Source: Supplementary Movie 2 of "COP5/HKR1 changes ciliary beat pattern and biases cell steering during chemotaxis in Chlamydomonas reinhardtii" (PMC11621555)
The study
The authors test how this swimming green alga with two cilia responds to ammonium, comparing wild-type and mutant strains in population assays and by tracking single cells.

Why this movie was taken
It is the microscope chemotaxis assay for wild-type strain CC-125. Cells in nitrogen-free medium are in a flow-free chambered coverglass between an agarose block with 7 mM ammonium and one with none. The movie description and figure schematic put the ammonium source to the left, just outside the view; the methods text says right. Single panel, 4x objective, even white light from a ring light above; no fluorescent marker is mentioned. Filming starts 60 s after cells were loaded and lasts 10 s at 30 frames per second; the printed clock runs from 60.0 to 70.0 s. Scale bar 500 µm.

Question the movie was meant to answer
How do wild-type cells swim in an ammonium gradient, and does their movement have any relation to the direction of the source?

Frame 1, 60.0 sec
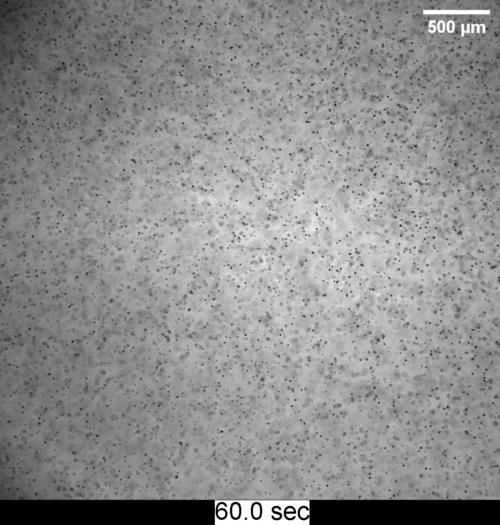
Each small dark dot is a single *Chlamydomonas* cell, about 10 µm across, that blocks light with its chloroplast and cell body. Its two cilia, too fine to resolve here, normally pull it forward in a breaststroke at roughly 100 µm/s while it rolls along a helical path. Known steering, as in phototaxis, comes from small differences between the two ciliary beats; how a chemical cue would reach the cilia is less clear. Ammonium is this alga's preferred nitrogen source, so cells in nitrogen-free medium have reason to seek it. The assay asks whether wild-type cells bias their swimming along ammonium diffusing from one agarose block, probably on the left, though the methods text says right. The even overhead light is meant to keep phototaxis from imitating that bias.

After 60 s, the cells are still dispersed across the nearly 4 mm field, with sharp and blurred cells showing that they occupy many depths. They form no dense band at either side, and the modest patchiness is hard to separate from uneven brightness. Diffusion alone would carry ammonium only about half a millimetre in a minute, so many cells may yet sense little. One frame cannot show swimming or direction, so this is the baseline.

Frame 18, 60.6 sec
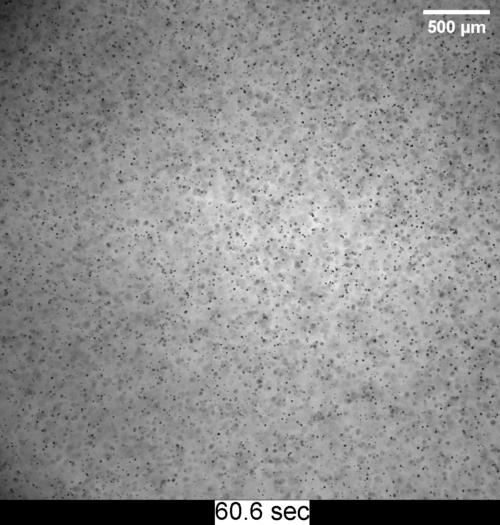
The cells already show two behaviours in the first 0.6 s. Some swim: they leave their neighbours at about 100 µm/s, in many directions, driven by roughly 30 breaststrokes at the known beat rate of about 50 per second. Many others do not swim. They keep their mutual spacing and slide together about 30 µm toward the presumed ammonium side, near 50 µm/s. Such agreement over millimetres, without individual speeds or headings, is what cells with still or missing cilia would do in moving fluid. The swimmers are therefore crossing a current, and neighbours change spacing because one kind of cell passes the other.

This matters for the question, because a current aimed at the source would make even randomly swimming cells look attracted. Lab-frame motion has to be split into what the fluid does and what the cilia do. The cells remain dispersed, which says little: perfectly directed swimmers would have crossed only about one-sixtieth of the field.

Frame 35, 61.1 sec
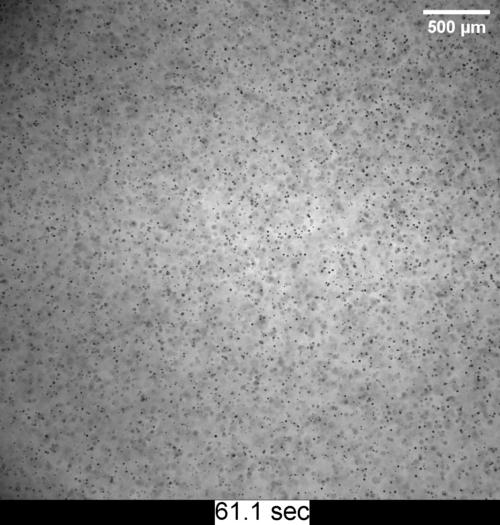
The non-swimming cells are carried steadily toward the presumed ammonium side, while the swimmers cross them in every direction. The dark pair near the centre belongs to the carried group: its darker member gains about 30 µm in half a second, matching the local current of nearly 50 µm/s, so it says nothing about attraction.

The swimmers tell a different story. As seen in the field, they divide almost evenly between sourceward and away. Once the current is subtracted, only about a third are heading sourceward by their own cilia; roughly 36% point within 45° of directly away and 13% within 45° of the source, where random headings would give 25% each. This is opposite to attraction if the ammonium lies on the left, and would fit attraction if it lies on the right, as the methods text says. A shared light cue could also align them. The population remains dispersed.

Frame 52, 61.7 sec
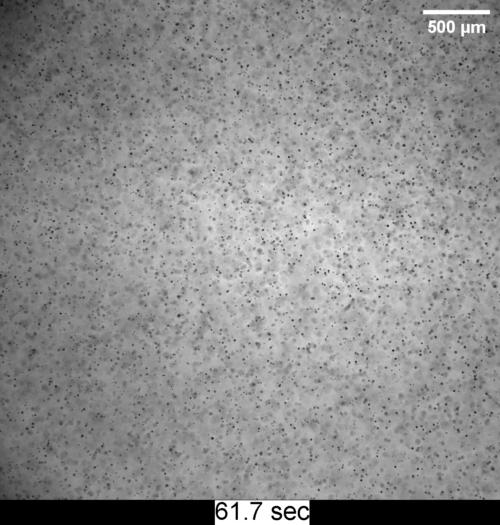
The swimmers are riding in the same current as the non-swimming cells. After the common motion of about 45 µm/s is removed, their speed is about 105 µm/s whichever way they head, which would not be so if they were in still fluid. The central pair moves on with the current, without a pause or turn.

Swimmers mostly hold their course, with few sharp reorientations among the paths that can be followed. Other work describes *Chlamydomonas* in the dark switching between synchronous and asynchronous ciliary beating, which resembles run-and-tumble and has been proposed as a basis for chemotaxis (PMC10319813). A gradient could act by changing those turns or by gentle steering; over 0.6 s neither can be told from simple persistence. The excess of swimmers heading away from the presumed source continues, so that preference was already present rather than being set up now. The population remains dispersed.

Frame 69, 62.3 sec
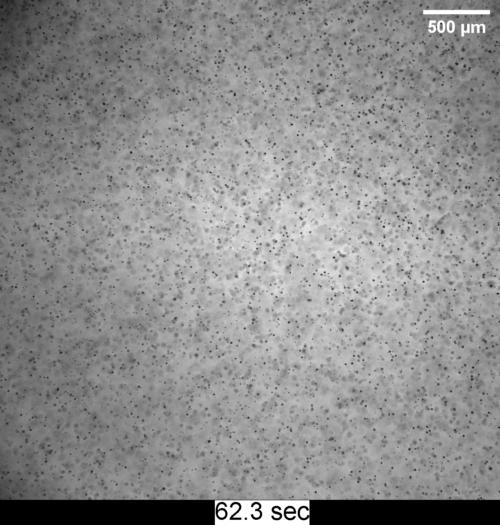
Moving fluid, rather than a moving sample, is carrying the non-swimming cells. They advance about 36 µm/s near the source side but nearly 50 µm/s on the far side, and those near the source also slip toward the lower edge of the field at about 35 µm/s while those opposite hardly slip at all. A stage or sample slide would shift all cells equally.

The swimmers still pass between them at about 105 µm/s, split nearly evenly between sourceward and away as seen in the field, but mostly heading away once the current is removed. What drives the fluid is not shown. Loading currents should fade within seconds in a millimetre-deep layer, so convection, evaporation or the weight of unevenly spread cells are likelier. The current is fast enough to imitate chemotaxis, and here it runs against the swimmers' own preference. The population remains dispersed.

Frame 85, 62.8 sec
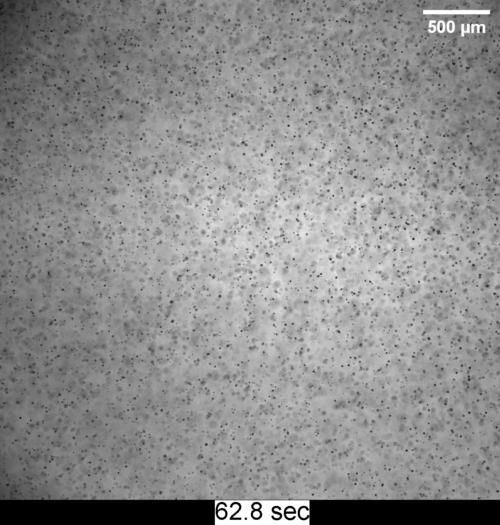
The current now carries the non-swimming cells a little more slowly toward the presumed ammonium side, at about 43 µm/s on average, and more obliquely. Cells on the source side slip toward the lower edge at about 40 µm/s, faster than they approach the source, while far-side cells move almost straight. The flow is therefore bending across the field, as part of a larger circulation might.

With the current this weak, the swimmers divide evenly between sourceward and away. Their own headings have not changed: about a third point sourceward after the current is removed. Convection in a closed chamber should return fluid at another depth, but I find no second group of non-swimming cells moving the opposite way within the depths in focus. No cell stays fixed, so none gives evidence of attachment to the glass. The population remains dispersed.

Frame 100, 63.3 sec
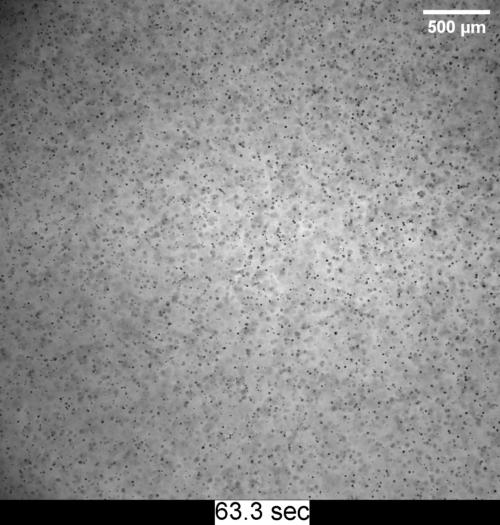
The swimmers show almost no net progress toward the presumed source in this interval: 48% move sourceward as seen in the field, and their mean drift that way is only about 12 µm/s. The non-swimming cells among them are carried sourceward at about 42 µm/s, the slowest so far. If ammonium on that side were drawing the cells, the swimmers should outpace passive cells; instead they lag behind by about 30 µm/s, because more of them are heading away.

The steps of the carried cells differ with place, about 30 µm/s near the source and 47 µm/s on the far side, so this is uneven flow rather than a sliding sample. The population is dispersed, with no build-up at either side.

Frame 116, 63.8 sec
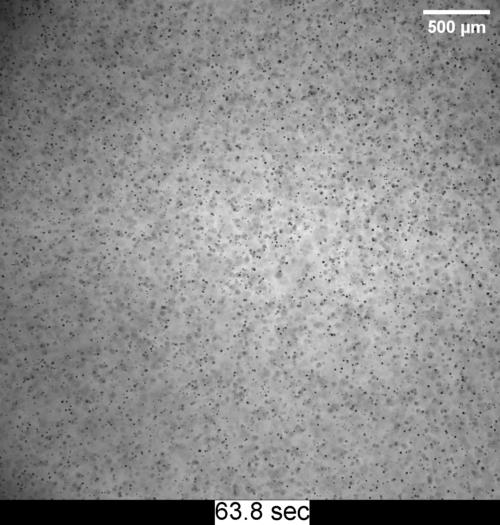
The current begins to quicken, carrying the non-swimming cells about 25 µm toward the presumed ammonium side in half a second (near 50 µm/s). Three sharp dark cells more than half a millimetre apart keep this pace smoothly, as passive bodies would. The lower cell's sideways slip of about 15 µm also matches the fluid, which moves obliquely there, so it needs no ciliary push. *Chlamydomonas* can shed its cilia under stress, and handling while loading could have immobilised some cells, but cilia are not resolved here.

The swimmers respond only by being carried: their speed through the fluid stays near 105 µm/s and about a third head sourceward, but slightly more than half now move that way in the field. The population stays dispersed.

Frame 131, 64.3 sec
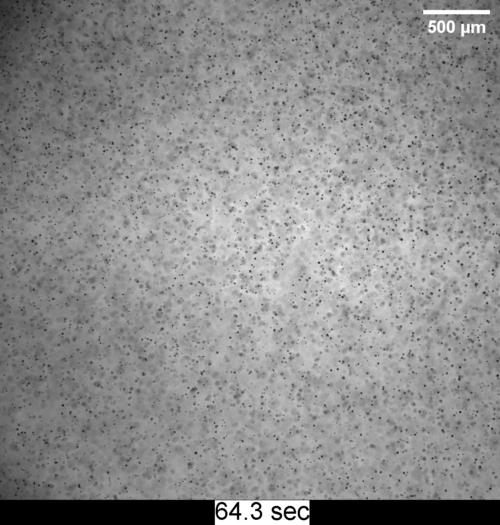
The current strengthens to about 58 µm/s toward the presumed ammonium side, and the non-swimming cells follow it across the whole field. Dark cells gaining 25 to 30 µm in half a second are moving with the fluid. Steps much larger than that mark cells whose cilia add to the current.

The swimmers are swept along too: 60% now advance sourceward, up from about half, although only 37% head that way through the fluid. A rise in sourceward movement that comes and goes with the current, while headings stay the same, is transport and not a chemotactic response. The blurred patch below the centre fades, as expected of swimmers overlapping briefly at different depths. The population remains dispersed.

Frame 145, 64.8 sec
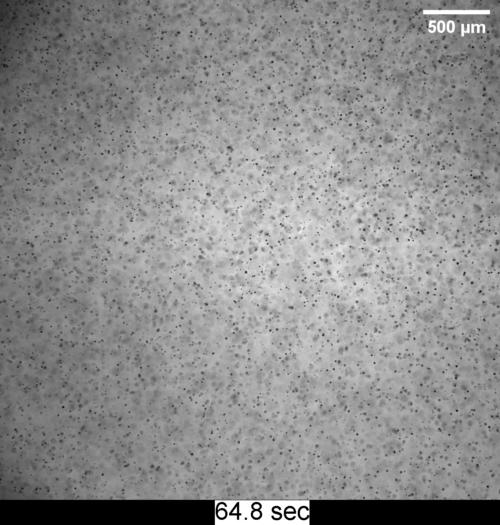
The non-swimming cells move sourceward at almost the same rate everywhere, about 60 µm/s on both the source side and the far side, because the current has become nearly even along the field. Their progress therefore carries no information about ammonium.

The swimmers' own headings are just as uniform. In the third of the field nearest the presumed source and in the third farthest from it, 14 to 15% of swimmers over the recording head within 45° of the source and 35 to 36% within 45° of directly away. Ammonium spreading by diffusion alone should still be steep only near its block, so cells sensing that gradient ought to differ between the two sides. A cue that acts equally everywhere, such as slightly directional light, fits better, unless loading had already mixed the ammonium. Swimmers still cross between the carried cells, and the population remains dispersed.

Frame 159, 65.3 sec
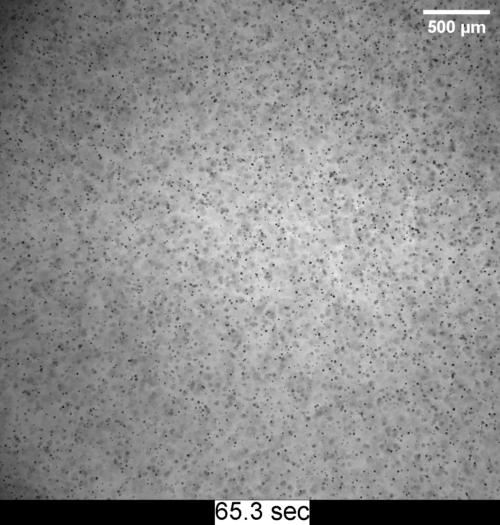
Most non-swimming cells ride the current at about 64 µm/s, which accounts for the 25 to 30 µm gained on both sides of the field. One dark cell on the source side, well below the centre, is different: it hardly moves in half a second while fluid passes it at about 60 µm/s. It is not attached, because over the preceding seconds it travelled about 240 µm toward the lower edge and 100 µm away from the source. It is probably swimming slowly against the current and nearly holding station, though slower fluid at its depth is possible.

It shows how lab-frame position hides effort: a cell heading away from the source by its own cilia can appear stationary. Other swimmers behave as before, with 64% carried sourceward but only about 35% heading there. The population stays dispersed.

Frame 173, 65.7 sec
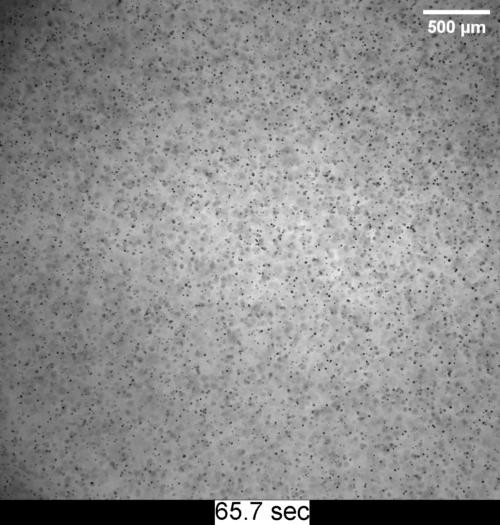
Progress toward the presumed source is uneven because swimming is added to, or subtracted from, one current. The non-swimming cells gain about 30 µm in this interval (66 µm/s). A cell gaining much more is swimming with the flow, and one that hardly advances, such as the dark cell on the source side, must be swimming against it if its fluid moves like that around it.

The tight cluster beyond the centre moves with the current, gaining about 30 to 35 µm while its cells begin to spread from a compact body into a chain. It is probably a few cells stuck together, and their loosening may come from weak shear in the fluid or from small ciliary movements. Such a passive body is a useful float for judging the flow. The swimmers' headings are unchanged, with about 35% sourceward once the current is removed, and the population remains dispersed.

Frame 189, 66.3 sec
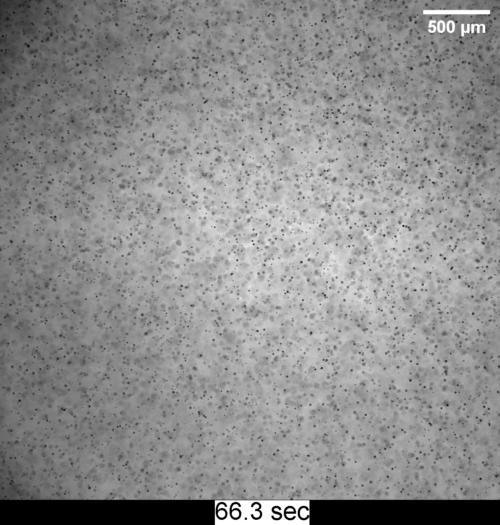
The tight cluster beyond the centre has opened into a short curved row of about four cells, roughly 60 µm long, and slides toward the presumed ammonium side at about 70 µm/s. The non-swimming single cells around it move at 62 to 65 µm/s, so the row is essentially passive. Cells joined with cilia beating in different directions would be expected to turn or tumble.

The slow cell on the source side again makes almost no headway while fluid passes it at about 60 µm/s, consistent with swimming against the flow. Across the field, swimmers keep their speed of about 104 µm/s through the fluid; 63% are carried sourceward, yet about 35% head that way by their own cilia and a similar share point almost directly away. The common motion therefore hides a preference for the other direction. The population remains dispersed.

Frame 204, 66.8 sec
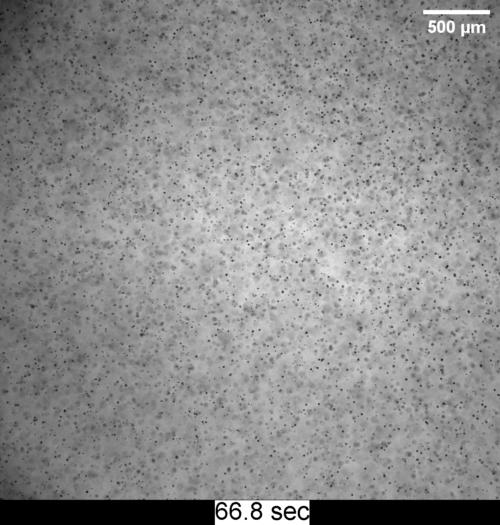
The current runs on at a nearly steady 64 µm/s toward the presumed source, carrying the row beyond the centre and the single non-swimming cells together. These cells serve as a built-in control, doing what killed cells would do: they show how much of the sourceward movement needs no cilia at all.

Measured against them, the swimmers fall behind. About 61% move sourceward in the field, with a mean progress near 36 µm/s, little more than half that of the passive cells. Only about a third head sourceward through the fluid. Attraction to a source on the left should have put the swimmers ahead. They could instead be responding to a cue on the other side, such as light, or ammonium if the block was on the right. The population remains dispersed.

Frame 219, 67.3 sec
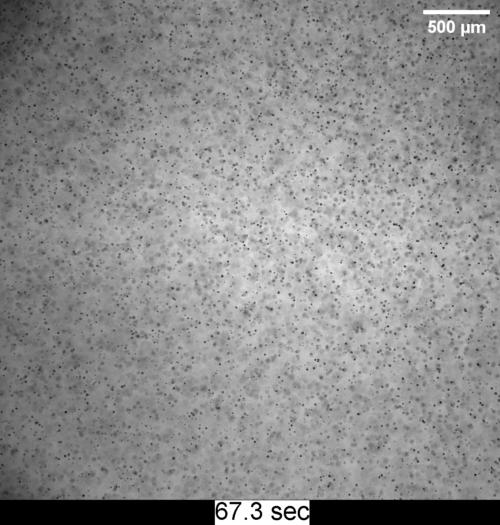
The non-swimming cells keep an even pace with the current, about 65 µm/s across most of the field, and the row beyond the centre travels with them. The row, about 60 µm long, holds its shape, so its cells are probably stuck together. Nitrogen loss turns *Chlamydomonas* into gametes whose cilia adhere, but CC-125 is a single mating type, making sexual clumping unlikely.

The dark patch below the centre lags, gaining only about 20 µm, because it is not a body at all. It resolves during this interval into two or three cells that begin to part, so it was a momentary overlap of swimmers. Its lag is no evidence that the current differs with depth. Swimmers elsewhere still cross the carried cells at about 105 µm/s with the same surplus of headings away from the presumed source. The population remains dispersed.

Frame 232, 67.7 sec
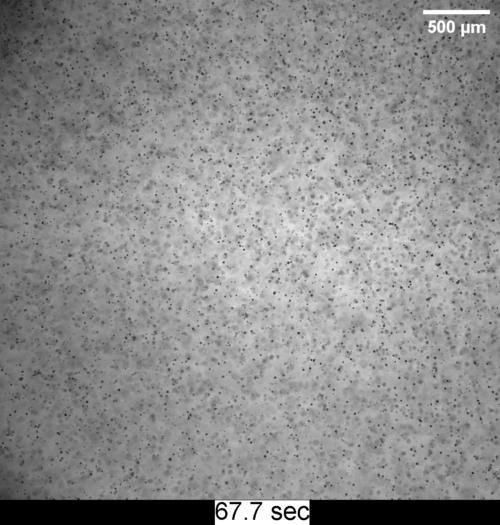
The current quickens slightly to about 69 µm/s, and the non-swimming cells and the row beyond the centre keep to it without a pause or turn. The row's cells hold the same curved arrangement, which favours adhesion and idle or weak cilia.

Below the centre, the former dark patch has come apart into separate cells on diverging paths. They were swimmers crossing at different depths. This contrast is the simplest test in the scene: bodies that keep their shape move with the fluid, while groups that dissolve are made of cells propelling themselves.

About 65% of swimmers now advance toward the presumed source, but the share heading there through the fluid is still near one third. The drift is clear, and it does not come from their steering. The population remains dispersed.

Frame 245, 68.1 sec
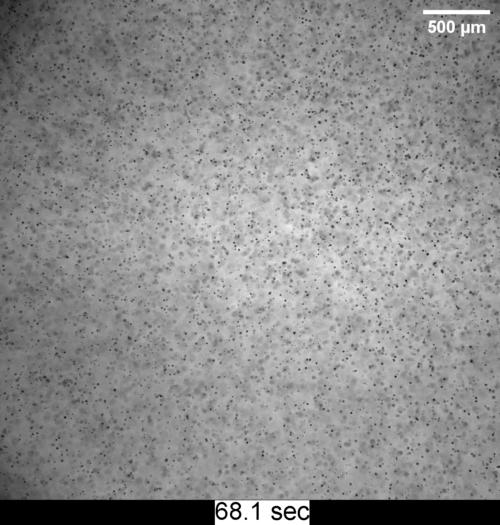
The current strengthens again, to about 75 µm/s toward the presumed source, and it is now faster near the source side (79 µm/s) than on the far side (70 µm/s). The non-swimming cells and the row beyond the centre speed up with it, as passive bodies must.

The swimmers are carried more strongly too: 72% advance sourceward, yet the split of their own headings stays as before, with about 36% sourceward through the fluid. A response to the flow itself should have grown or turned as the current nearly doubled over the last few seconds, and a growing attraction should have changed the headings. Neither appears.

In other work *Chlamydomonas* rolls once or twice a second as it swims (PMC7617974), but such small helical movements are near the resolution here. Speed relative to the carried cells identifies swimmers better than wobble does. The population remains dispersed.

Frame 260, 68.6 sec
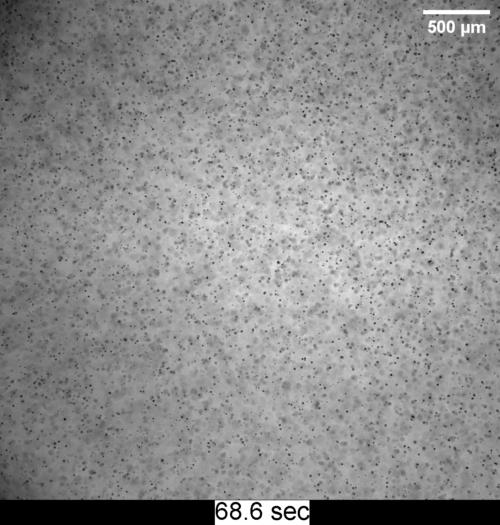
The current reaches its fastest pace so far, carrying non-swimming cells at about 79 µm/s on average and 85 µm/s near the presumed source side. It has also turned: around 63 s it slanted toward the lower edge of the field, and now it slants slightly toward the upper edge on the far side. A flow that changes speed and direction within seconds is being driven, perhaps by thermal convection, evaporation or the cells' own weight. In other work, swimming *Chlamydomonas* gathered by light set up convection rolls that carry passive particles (PMC13014229), but no plumes or dense bands appear here.

The row beyond the centre is carried along, though a gap is opening behind its leading pair. Three quarters of swimmers now move sourceward, and a third head that way through the fluid, so the alignment is still the current's and not theirs. The population remains dispersed.

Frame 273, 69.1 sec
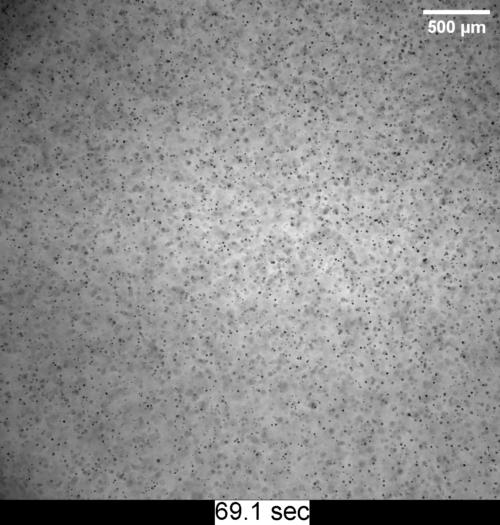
Cells do make headway against the current, even now that it carries passive cells at about 78 µm/s. Roughly a quarter of the swimmers move away from the presumed source in the field. Through the fluid about 37% head within 45° of directly away, but at about 103 µm/s most of their effort is cancelled, so they appear slow and are easy to overlook. The fast, eye-catching cells are those swimming with the flow.

The dark cell on the source side, the same one seen hardly moving earlier, shows this balance: it gains nothing toward the source while slipping about 10 to 15 µm sideways. It is not attached, and it is probably swimming against the flow. The row and the dark bodies around it are carried along. The population stays dispersed.

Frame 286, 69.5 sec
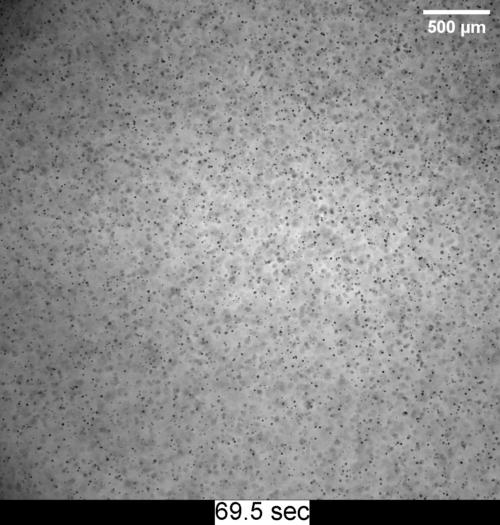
The current holds near 76 µm/s, and its sideways slant differs across the field: non-swimming cells on the far side slip toward the upper edge at about 30 µm/s, those in the middle hardly slip, and those near the source side slip the other way at about 14 µm/s. The shared slip of neighbouring dark bodies is therefore local flow. A common light cue would give one heading everywhere and would not move cells that are not swimming.

Swimmers continue to cross at about 102 µm/s, with 71% carried sourceward and about a third heading there by their own cilia. The population remains dispersed. That says little about attraction, since carried cells that leave on the source side are replaced from the far side, and accumulation would appear only where cells slow or stop, perhaps at the block outside the view.

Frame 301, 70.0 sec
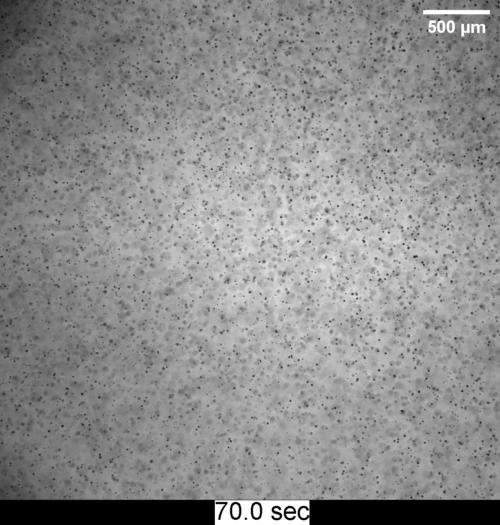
The current persists to the end, at about 75 µm/s, and the swimmers still cross it without turning toward the presumed source. Nearly all the cells that can be followed through the whole ten seconds are carried cells. They end about 600 µm nearer the source side, 99% of them displaced that way, without having needed cilia.

The swimmers, at about 102 µm/s through the fluid, finish as they began: about a third head sourceward, 16% within 45° of the source and 38% within 45° of directly away. About 70% of them move sourceward in the field only because the current is strong; around 63 s, when it was weak, about half did. The cells are no denser on either side than at the start.

Wild-type cells thus show a steady directional preference beneath the drift, but it points away from a source on the left. Reversing the source, and removing it, would show whether ammonium sets that preference.

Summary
Two kinds of *Chlamydomonas* cell share this field. Swimmers, about 40% of the half-second paths that could be followed, pull themselves through the fluid at about 105 µm/s. A similar or slightly larger share do not swim and are carried together toward the presumed ammonium side. This shared motion is a current: it varies across the field, which excludes a sliding sample, and the swimmers ride in it too. It fell from about 50 µm/s at 60 s to 42 µm/s at 63.3 s, then rose to nearly 80 µm/s by 68.6 s, while its slant changed. The swimmers' movement in the field followed it: 48% advanced sourceward at 63.3 s and 75% at 68.6 s. Their own headings did not. Once the current is subtracted, about a third head sourceward throughout; 14% point within 45° of the left-hand source and 36% within 45° of directly away (25% each if random). The bias was present from the start and was equal near and far from the source. A row of about four adhering cells moved with the current, and cell density did not change at either side in ten seconds.

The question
Largely, but not as the raw movement suggests. Wild-type cells swim on fairly straight paths, with few sharp turns among those followed, and have a weak, steady directional preference. The conspicuous sourceward motion (best seen at 68.6–70.0 s) is mainly fluid transport, shown by non-swimming cells carried about 600 µm in ten seconds. The swimmers' own preference points away from a source on the left and is slanted toward the lower edge. If the source was on the right, as the methods text says, it would fit attraction. The movie cannot name the cue: the bias does not strengthen toward either side, as a young diffusion gradient would predict, so directional light or another common cue remains possible. In earlier work CC-125 gathered at ammonium over hours and appeared neutral in a phototaxis test, and ammonium migration in dishes advanced at only about 0.6–1.2 µm/s (PMC10319813), so ten seconds need not show that response. Reversed-source and no-ammonium recordings, corrected for flow, are needed.

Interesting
First, the swimmers head away from the supposed source while the current carries them toward it (all intervals; clearest at 63.3 s, when the two nearly cancel). Confidence is high for the bias and low for its cause; the conflicting source positions matter here. It did not strengthen or turn to follow the current, which argues against a response to flow. Repeating with the block on the other side and the light turned would test it.

Second, the nominally flow-free chamber has a changing current of 42–79 µm/s. Confidence is high. The first frames of the study's whole-chamber movie also show finger-like streaks and uneven density, which could reflect convection. Beads at several depths would show its source and any return flow.

Third, nearly half of the followed paths are non-swimming, and they are commoner on the far side, while swimmers are commoner near the source (throughout). These cells may have shed or stilled their cilia after handling. Confidence is high that they are passive but low for the uneven spread, which focus or crowding could produce. Higher magnification of their cilia would decide.

Fourth, one dark source-side cell hardly advanced at 64.3–66.3 s and again at 69.1 s. It travelled sideways for hundreds of micrometres in between and before, so it was not attached; it was probably swimming against the current. Confidence is moderate, since slower fluid at its depth is possible. Tracking its depth beside beads would tell.

